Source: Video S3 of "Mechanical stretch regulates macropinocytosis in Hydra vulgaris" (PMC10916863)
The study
The authors image the outer (ectodermal) epithelium of Hydra and test how mechanical and chemical treatments affect macropinocytosis. Pieces of body column heal into hollow spheroids, which can be injected with medium through a micropipette.

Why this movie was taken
To apply stretch directly. Part A: transmitted-light-type view of a spheroid with a microinjection needle; no scale given. Part B: spheroids expressing LifeAct-GFP (actin; grey) in the ectoderm, which labels basal myonemes, apical cell junctions and ring-shaped macropinocytic cups. Top: still images before puncture (single time point). Bottom: time-courses after mock inflation (left; needle inserted for 3 min, no injection) or inflation (right; over 2-3 min). Maximum projections of 35-100 µm z-stacks; scale bars 20 µm. Clock hh:mm:ss; in B it counts from needle removal and reaches 01:00:00, so the two parts do not share one timeline. Panel brightness may not be comparable.

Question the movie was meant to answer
What happens to a spheroid when medium is injected, and how does the number of macropinocytic cups compare before and over time after inflation or mock inflation?

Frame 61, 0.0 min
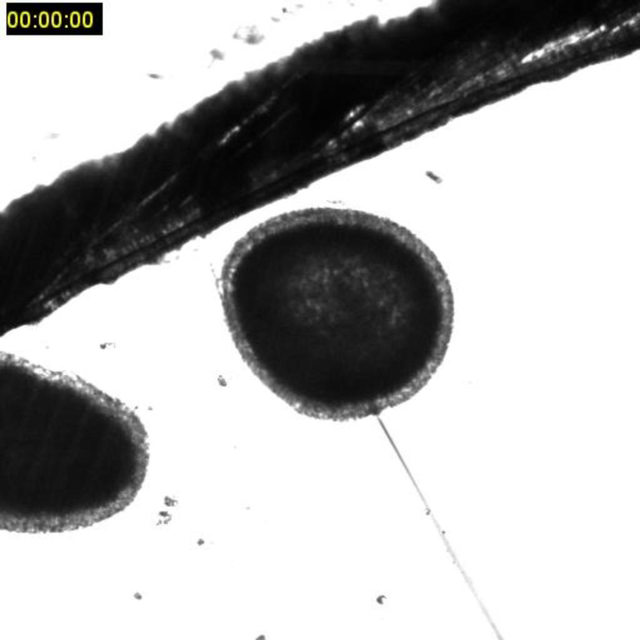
The spheroid is a piece of Hydra body column that has healed into a closed, hollow, two-layered ball. Its ectoderm forms the paler, granular outer rim. The much darker mass inside is probably endoderm, whose cells are thick and full of light-absorbing inclusions, and the slightly brighter centre fits a fluid-filled cavity where light crosses less tissue, though the lumen itself is not resolved.

In Hydra, both layers are epitheliomuscular: cells are sealed by apical junctions, carry contractile basal myonemes and sit on a shared extracellular matrix, the mesoglea. Spheroids normally take up water and swell slowly, then rupture and deflate (PMC11925399). Ectodermal cells also gulp outside medium by raising actin-rich apical ruffles that close as macropinocytic cups. Stretch might suppress cups in two ways: by using up the slack membrane they probably need, or by opening mechanosensitive calcium channels, since activating Piezo1 blocks ruffling and macropinocytosis in human A431 cells (PMC9012786). Injecting medium tests the effect of stretch directly, without waiting for osmotic swelling.

At this moment the spheroid appears uninflated: its ectoderm is thick and continuous, and its outline is rounded but slightly flattened on one flank, as expected of a wall not under high tension. The needle meets the ectoderm, but whether its tip has reached the lumen is unclear. A second spheroid lies nearby, without a visible needle. Cups cannot be seen in this unlabelled view.

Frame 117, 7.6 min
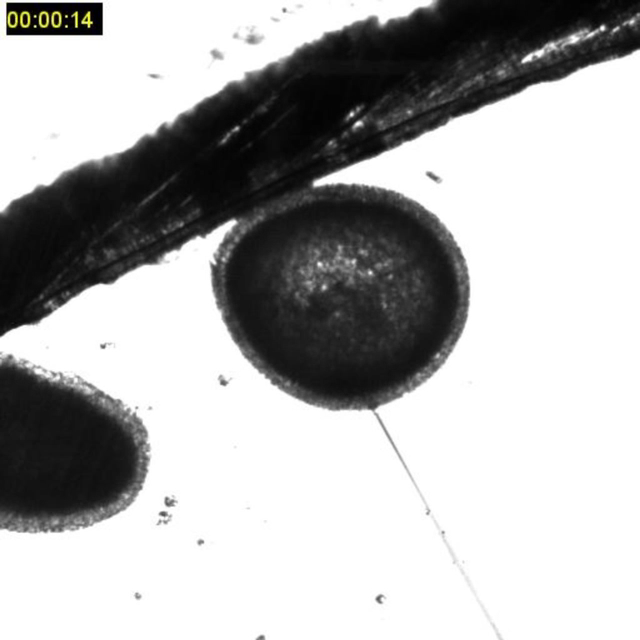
Injected medium is now inflating the spheroid. By the on-screen clock only 14 s have passed: the ball barely changes for about 2 s, then widens steadily, slowing near the end. Its width rises roughly 11% and its height about 7%, so surface area has probably grown by nearly a fifth. That is far too fast for osmotic swelling, and the neighbouring spheroid keeps its size, so the needle tip has almost certainly reached the lumen, settling the earlier doubt.

The sealed epithelia hold the fluid, and rising pressure probably stretches both layers over the mesoglea. The centre transmits more light, with distinct bright speckles, while the neighbour stays equally dark; this fits endoderm thinning and spreading its absorbing inclusions. The ectodermal rim stays continuous but becomes roughly a tenth thinner, as expected if its cells flatten to cover more area; no leakage is visible. Between about 2 and 9 s the whole ball is also pushed away from the needle, against the adjacent dark object, which may contribute to its uneven shape. Any effect on cups remains invisible here.

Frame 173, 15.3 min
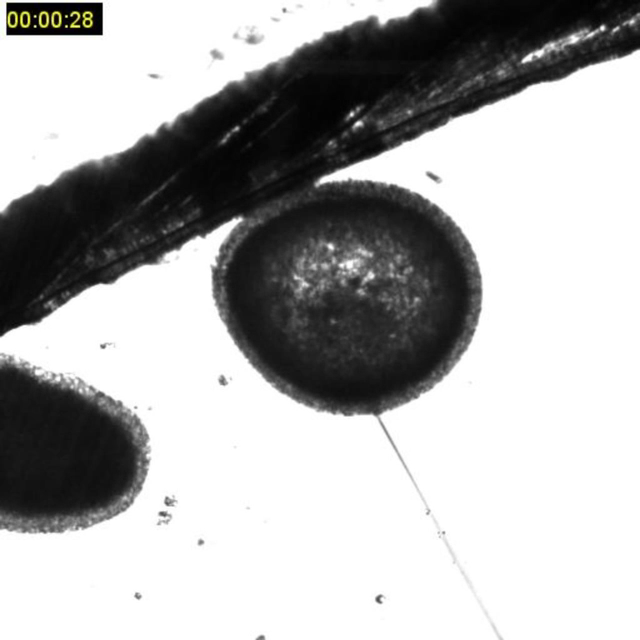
Injection continues to fill the lumen, but the spheroid now swells more slowly: over another 14 s of clock time its width grows 4-5% and its height about 3%, adding roughly 8% to surface area, against nearly a fifth in the previous interval. Growth is gradual, with no sudden deflation, so the epithelial seal appears to be holding, including around the needle, where no leak is visible. The slowdown could mean that the stretched wall resists more, or simply that less medium is being delivered; pressure is not shown.

The wall facing the dark object stays nearly fixed while the opposite, free side moves outward, so contact probably constrains where the tissue can expand. Bright patches in the centre enlarge and merge, supporting further thinning of the light-absorbing endoderm. The ectoderm remains continuous and is now perhaps 12% thinner than at the start, most clearly near the needle, so the outer layer is stretching too. The uninjected neighbour is unchanged.

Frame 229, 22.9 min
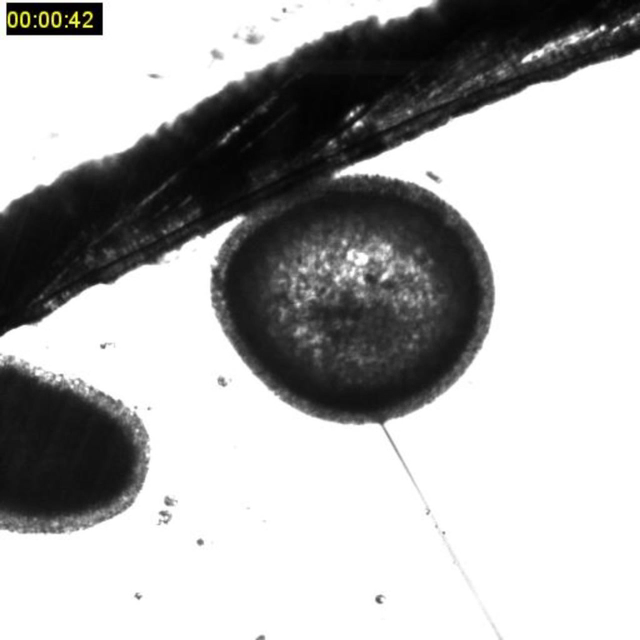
The spheroid keeps filling steadily until about 38 s, then almost stops growing for some 3 s. Up to that pause, its width has grown about 5% and its height about 3% since the last view, adding roughly 6% to surface area. The pause could mean that injection is ending or that the wall now balances the delivery pressure; nothing here separates these. Since the start, surface area has probably risen by about a third, which implies around 55% more volume if depth grew in proportion.

The free walls again do most of the moving, and the ectoderm slides outward along the needle while staying closed around it, forming only a slight pucker. The opposite side spreads further along the dark object. The transparent central region widens as its bright patches spread, consistent with continued endoderm thinning, but a darker central patch persists, so thinning or inclusion content is probably uneven. The ectodermal rim remains unbroken, and the uninjected neighbour is unchanged.

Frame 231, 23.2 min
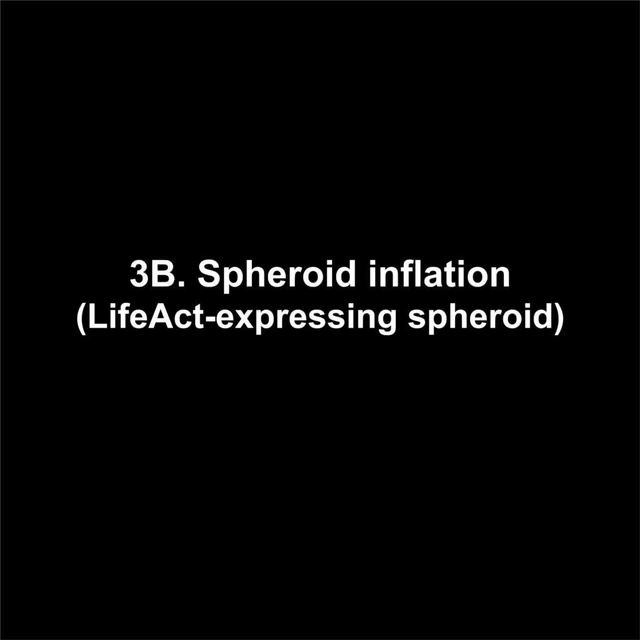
The first spheroid is still inflated and intact when last seen, but in the final half-second its wall is drawn out along the needle by about 4% of its diameter, more than it had moved there in the previous 10 s. The needle turns fainter at the same moment, so it is probably starting to be withdrawn, with the ectoderm gripping it. The wall neither ruptures nor deflates. A bilayer that has gained about a third in area within 42 s therefore still holds its fluid. The sequence stops before the needle is out, so it cannot show whether the puncture seals or the stretch persists.

The movie now moves to LifeAct-GFP spheroids, with only a title in view, so there is no new biology yet. LifeAct binds filamentous actin, so this part can test what transmitted light could not: whether ectodermal cells stop building cups when stretched. If tension limits cup formation, inflation should leave fewer actin rings than mock inflation. The mock control matters because puncture alone could alter actin, for example through wound signalling or contraction. Recovery of cups over the following hour would probably mean that tension had relaxed, a stretch signal had faded or the cells had adapted.

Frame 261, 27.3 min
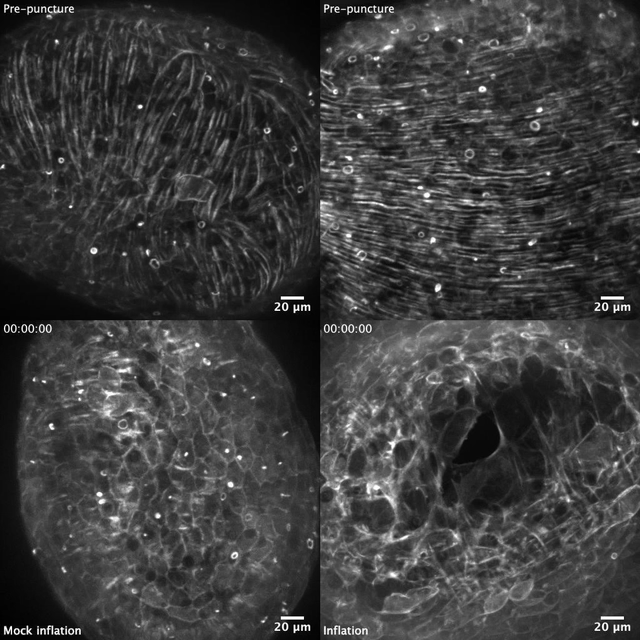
Injection has sharply reduced the ectoderm's macropinocytic cups, while puncture alone has not. Before puncture, both spheroids carry dozens of LifeAct-labelled rings and compact spots above long, parallel myonemes. In the authors' close-up of a single cup, the ring opens, contracts to a compact spot and fades over about 5 min, so the two shapes are probably open and closing cups. Just after needle removal, the mock-inflated ectoderm still has many, but the inflated one shows only one clear ring and a few ambiguous spots. Stretch could use up the slack apical membrane that cups need, or trigger a signal that stops them: in the authors' separate GCaMP6s spheroid, ectodermal calcium rises within a minute of inflation. Tangled bright actin could also hide some cups.

The inflated ectoderm also has an unlabelled gap about 40 µm across, probably the needle wound or a tear, ringed by broad, thin-looking cells with actin fibres and disordered bundles. Endoderm is unlabelled, so the gap need not reach the lumen. Local damage may therefore contribute, but cups are scarce well beyond it too. The mock ectoderm shows more junctions and shorter, patchier myonemes than before, which could reflect puncture-induced contraction or a different imaged region.

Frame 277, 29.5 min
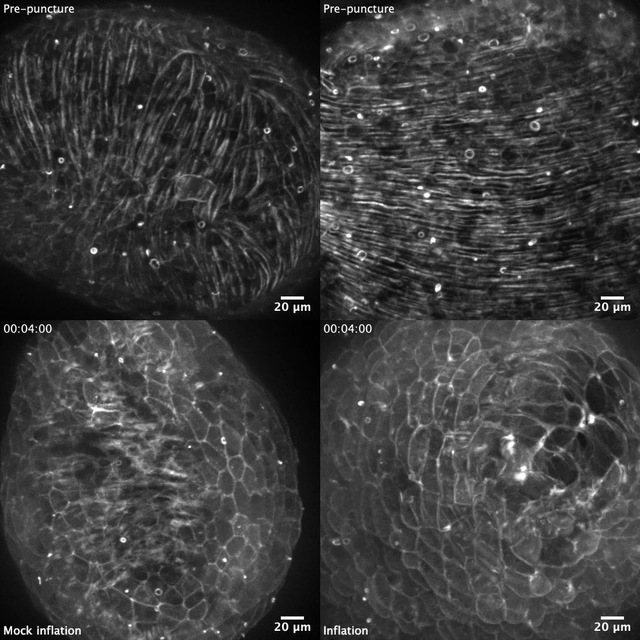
The inflated ectoderm draws its wound almost shut within about 4 min, which supports reading the gap as a needle hole or tear. The opening narrows to a slit by 2 min and is nearly gone by 3:15, while LifeAct-labelled actin concentrates at its meeting edges. By 4 min the tissue has shifted and only a pinched actin focus marks the site, though sealing down to the lumen cannot be seen. Surrounding cells line up in arcs around it, as expected if they are drawn inward. Actomyosin contraction at the margin could pull the edges together, but no complete actin ring is clear, so cell spreading or falling lumen pressure may also contribute. Separately, about 65-80 µm from the wound, two bright actin patches flank a single rounded cell from about 1 min onward, possibly a damaged cell being squeezed by its neighbours.

The tangled actin thins out and apical junctions become clearer, yet only a handful of rings and spots appear, mostly away from the wound. Hidden cups therefore explain less of the scarcity, and closure has not quickly restored them. The mock ectoderm keeps more cups, but fewer than at the start, so puncture may have a mild effect of its own.

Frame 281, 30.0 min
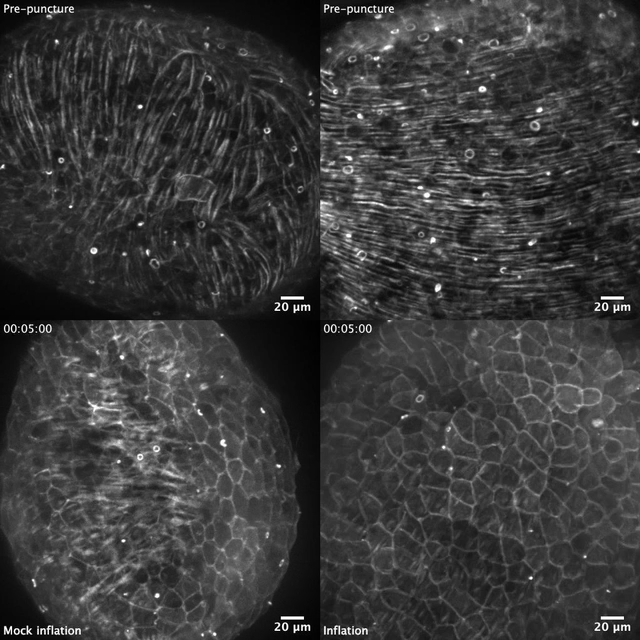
The inflated ectoderm remains nearly free of cups even well away from the wound, so local damage alone is unlikely to explain their loss. The spheroid rolls quickly from about 4:15 and is still moving at 5:00, by around 100 µm between views near the end, carrying the wound to its edge and then out of sight. The regular polygonal cells at 5:00 are therefore mostly different tissue, not remodelled wound tissue. Their junctions are sharp, with faint short myonemes beneath, yet they bear only one clear ring, a smaller one and a few spots. Spontaneous contraction or release from contact could drive the roll, but repositioning is possible too.

As the surface turns in profile, the rounded cell flanked by two actin foci bulges outward. It lies about 65 µm from the pinched wound, so it is not a plug; it is more likely a damaged or dying cell being pushed out, though its release is not seen. The wound passes over the edge before complete sealing can be judged.

In the mock ectoderm, cups are now fewer than at needle removal, yet two clear rings appear over the myoneme-rich centre by 4:45 and persist, suggesting that punctured but unstretched tissue can still form cups.

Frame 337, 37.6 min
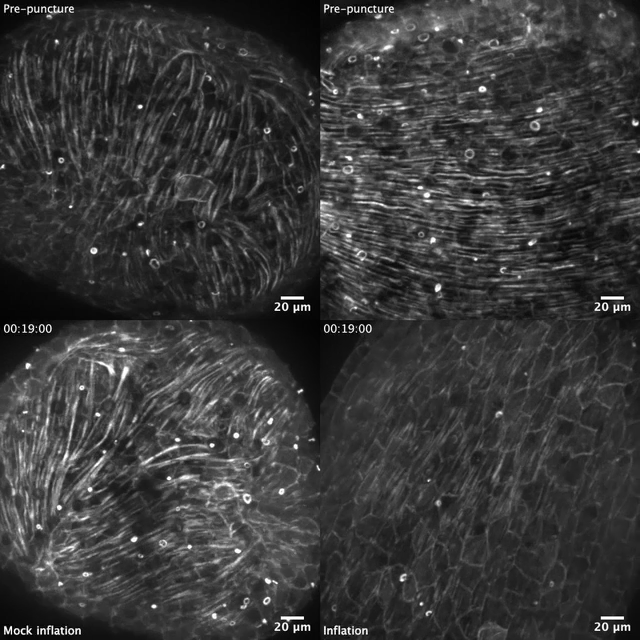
The punctured but unstretched ectoderm now makes cups at roughly its pre-puncture level, while the stretched ectoderm is still suppressed 19 min after needle removal. In the mock spheroid, LifeAct-labelled rings and spots stay about a third below their starting number until roughly 10 min, then build to a few dozen by 12-14 min and remain numerous. Individual rings come and go between views, which suggests continuing turnover. Puncture therefore probably has an effect of its own, but a smaller and shorter one than inflation.

The mock myonemes also look long and continuous again, probably because the tissue has relaxed from a puncture-induced contraction. The spheroid has shifted too, including one jump of about 50 µm near 13:45: one bright, actin-rich cell and its surroundings move across the field as new tissue enters, so part of the change is a different region.

The inflated ectoderm drifts until about 10 min, then settles into broad cells with faint junctions and thin, aligned myonemes. Only a handful of rings and spots appear at any time, fewest at about 9-11 min, with no clear recovery. This fits sustained membrane tension, though tension is not measured, and lasting injury or a lasting stretch signal could contribute.

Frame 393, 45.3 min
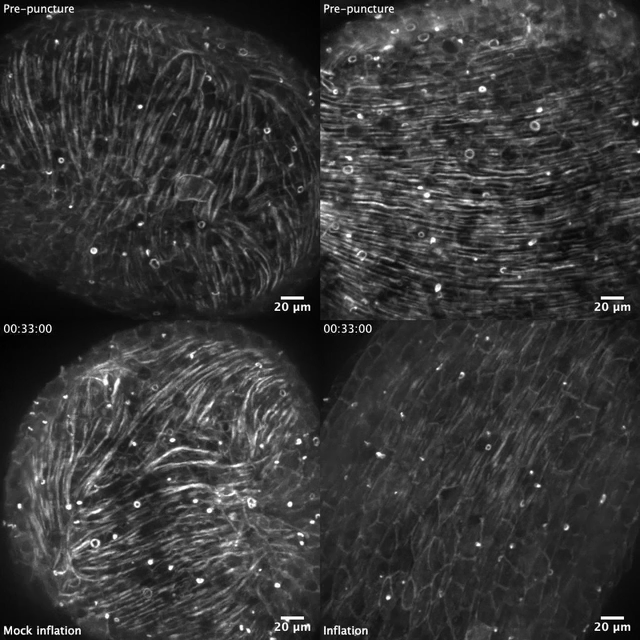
The stretched ectoderm is starting to make cups again, though still fewer than before inflation or than the mock tissue. Over these 14 min, its LifeAct-labelled rings and spots rise from a handful to more than twenty, climbing from about 25 min and peaking near 31 min. The first wave includes clear open rings at 28-31 min, several of which contract to compact spots by 33 min, the order seen as a single cup closes in the authors' close-up movie. Cells can therefore already raise and close whole cups. Suppression is at least partly reversible, making lasting injury a weaker explanation.

The cells remain broad with thin myonemes, so the spheroid has not obviously deflated. Slow leakage or tissue creep could still lower tension: in the authors' calcium-reporter spheroid, the outline returns to about its starting size within roughly 25 min of inflation. A calcium signal could also fade, or cells could add apical membrane to regain slack. A brief shift at about 21 min shows more polygonal junctions and then largely reverses, possibly a contraction or roll.

The mock ectoderm keeps dozens of cups turning over while its distinctive myoneme bundles persist, so this turnover occurs within largely the same tissue.

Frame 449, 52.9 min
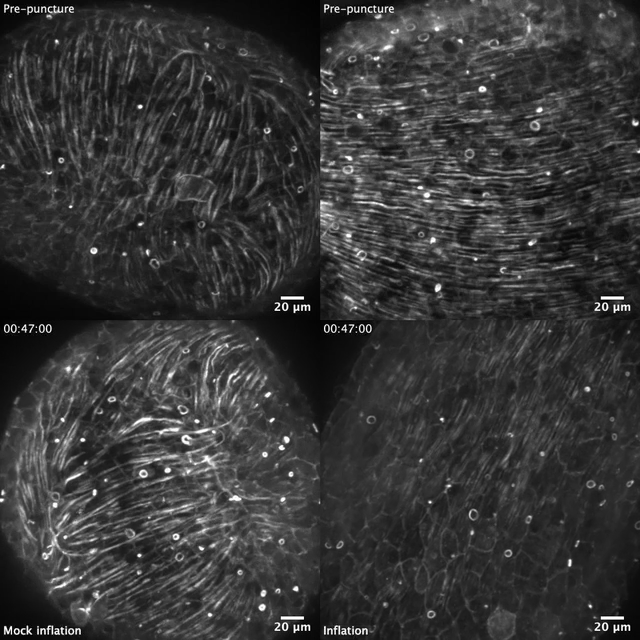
The stretched ectoderm's recovery comes in waves: cups fall to about half their 31-33 min number between roughly 34 and 40 min, then return to about twenty-five to thirty by 43-47 min. Few new rings replace the closing cups during the lull, which suggests that cells which resumed cup formation together also closed together, so output dips before the next set opens. By 47 min many cups are again clear open LifeAct rings, several 5-9 µm across, so cells can raise and spread wide apical ruffles, which probably requires slack membrane. Counts still fall short of the mock and pre-puncture tissue.

This happens in largely the same region, as a distinctive rounded, speckled cell stays in view and moves only slightly. Cells remain broad and myonemes thin and aligned, so cups return without obvious tissue shrinkage. That fits local adjustment, such as adding apical membrane, relaxing cortical tension or losing a stretch signal, although a slow leak too small to see remains possible.

The mock ectoderm keeps dozens of rings turning over between views. Its spheroid shifts at about 35-38 min, but the same myoneme bundles persist, so cup production looks steady.

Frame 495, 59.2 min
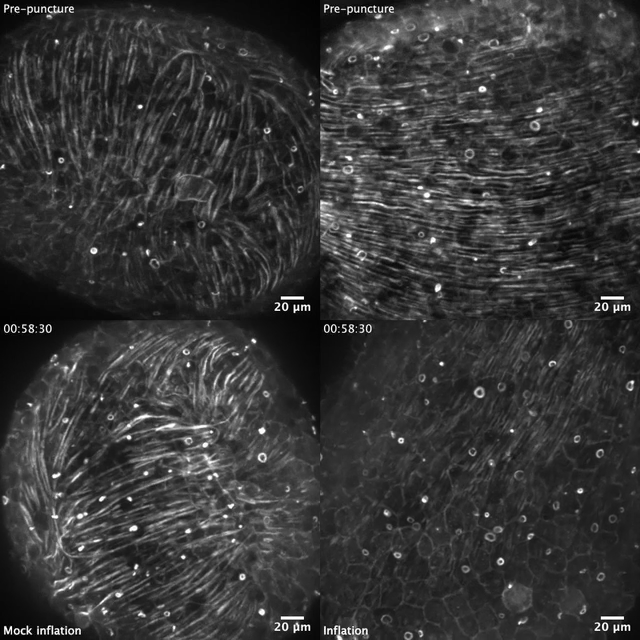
The stretched ectoderm is still gaining cups: by 58:30 after needle removal it carries roughly forty prominent LifeAct rings and spots, over fifty with faint ones, against about twenty-five to thirty-five at 47 min. That at least matches its own pre-puncture view and approaches the mock tissue. The rise is gradual, and open rings now outnumber compact spots, so many cups are at the spread stage together. They lie across both the polygonal-junction area and the myoneme-rich area, so recovery is tissue-wide.

Cells remain broad and myonemes thin. The rounded, speckled cell keeps its size but moves about 25 µm, so some tissue has slid into view, too little to explain the gain. Recovery without obvious shrinkage is compatible with regained apical slack, through membrane addition or cortical relaxation, but slow leakage and fading stretch or wound signals remain possible because tension is not measured.

The mock ectoderm keeps dozens of cups turning over among the same myonemes. More look compact at the end, perhaps because many are closing together, but the shift is brief.

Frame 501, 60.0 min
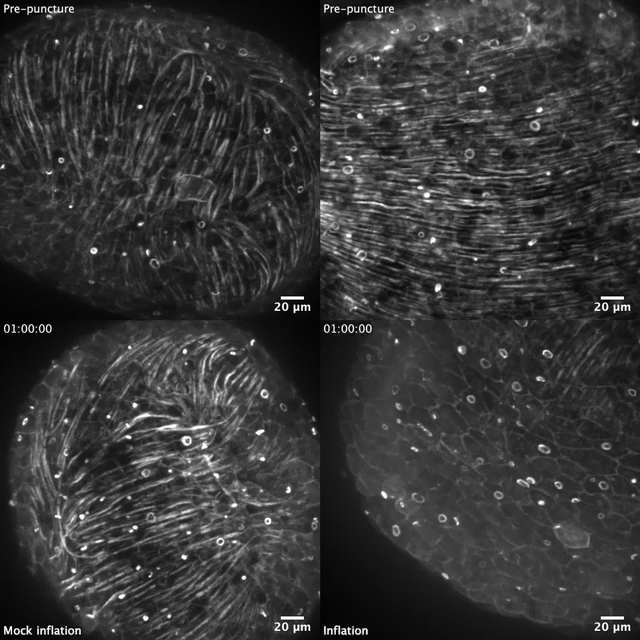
The stretched ectoderm ends the hour with about 35-40 prominent cups, close to its own pre-puncture view and the mock, so its recovery holds. Between 58:45 and 59:00 the spheroid rolls abruptly, carrying the speckled cell roughly 50 µm and exposing its curved flank. This newly visible tissue also bears cups, so recovery is not confined to the region watched earlier. Many LifeAct rings now look oval, probably because the surface is tilted. Individual cups ride along: one neighbouring pair persists for about 90 s, well within the roughly 5 min over which a single cup opens and closes in the authors' close-up movie. Spontaneous contraction could drive the roll, but passive settling is possible.

The mock ectoderm shows more open rings again, so the compact look I noted was probably ordinary turnover.

Overall, injection suppresses cups strongly but reversibly, whereas puncture alone causes only a smaller, shorter dip. This supports control by stretch, although tension was not measured, lost slack is not separated from stretch-triggered calcium signalling, the inflated tissue was wounded more visibly, and only one spheroid per treatment is shown.

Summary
Hydra's sealed two-layered wall holds injected fluid and transmits the resulting stretch to the ectoderm, whose cells build actin-rich macropinocytic cups apically. In Part A (clock 0-42 s), injection widens the spheroid and raises its estimated surface area by about a third. The ectoderm thins by roughly a tenth, and the centre transmits more light, probably because the endoderm thins too. No rupture is seen; in the last half-second the wall is pulled along the needle, probably as withdrawal begins.

In Part B, LifeAct-labelled cups number in the dozens before puncture. At needle removal the mock ectoderm still has many, while the inflated one has almost none and an open wound, which largely closes by about 4 min. Mock tissue dips by about a third until roughly 10 min, then makes dozens of cups from 12-14 min onward. Inflated tissue stays suppressed to about 25 min, makes a first wave of cups at 28-33 min, dips at 34-40 min, and climbs again to about forty by 60 min. Stretch may remove the slack apical membrane that cups need or trigger a calcium signal that stops them. Neither tension nor calcium was measured here.

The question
Injected medium swells the spheroid within seconds, and its wall stays intact while in view (Part A, 0 and 42 s). Inflation cuts cups from dozens to a handful, whereas mock inflation causes a smaller, shorter dip (Part B, 5:00 to 14:00). Inflated tissue recovers partly by 33:00 and reaches about its pre-puncture number by 1:00:00, while the mock keeps dozens.

The movie answers clearly for these two spheroids, but only partly as a general claim. Each treatment has one example, the tissue rolls so different regions are compared, projections may hide cups, and the inflated ectoderm was visibly wounded. Stretch is the likeliest cause, but it is not isolated.

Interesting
1. Recovery comes in waves: open rings at 28-31 min, compact spots by 33 min, a lull, then a second rise. A single cup opens and closes in about 5 min in the authors' close-up movie, so many cells may resume and finish together. I am fairly sure of the lull but unsure whether it reflects synchrony. Tracking single cells through several cups would test it.

2. What releases the block is open. Cells stay broad, which suggests added apical membrane or a fading signal: in the authors' separate GCaMP6s spheroid, calcium surges during inflation, and in human A431 cells activating Piezo1 blocks macropinocytosis (PMC9012786). That calcium spheroid also returns to about its starting outline within roughly 25 min, so slow deflation is a real alternative. Measuring lumen volume, tension and calcium with cup number in one spheroid would separate these.

3. The ectodermal gap narrows to a slit by 2 min and is nearly gone by 3:15, with an actin focus and cells aligned in arcs. A rounded cell flanked by two actin patches lies about 65 µm away and may be damaged and on its way out. Closure is fairly certain, but its mechanism and completeness are not. Myosin inhibition, a lumen dye and a dead-cell stain would help.

4. Mock myonemes look short and patchy at first, then long and continuous by about 14 min, as cups rebound. Puncture may trigger contraction that later relaxes. Confidence is low because the region shifts. Calcium imaging during puncture, with the same cells tracked, would test it.

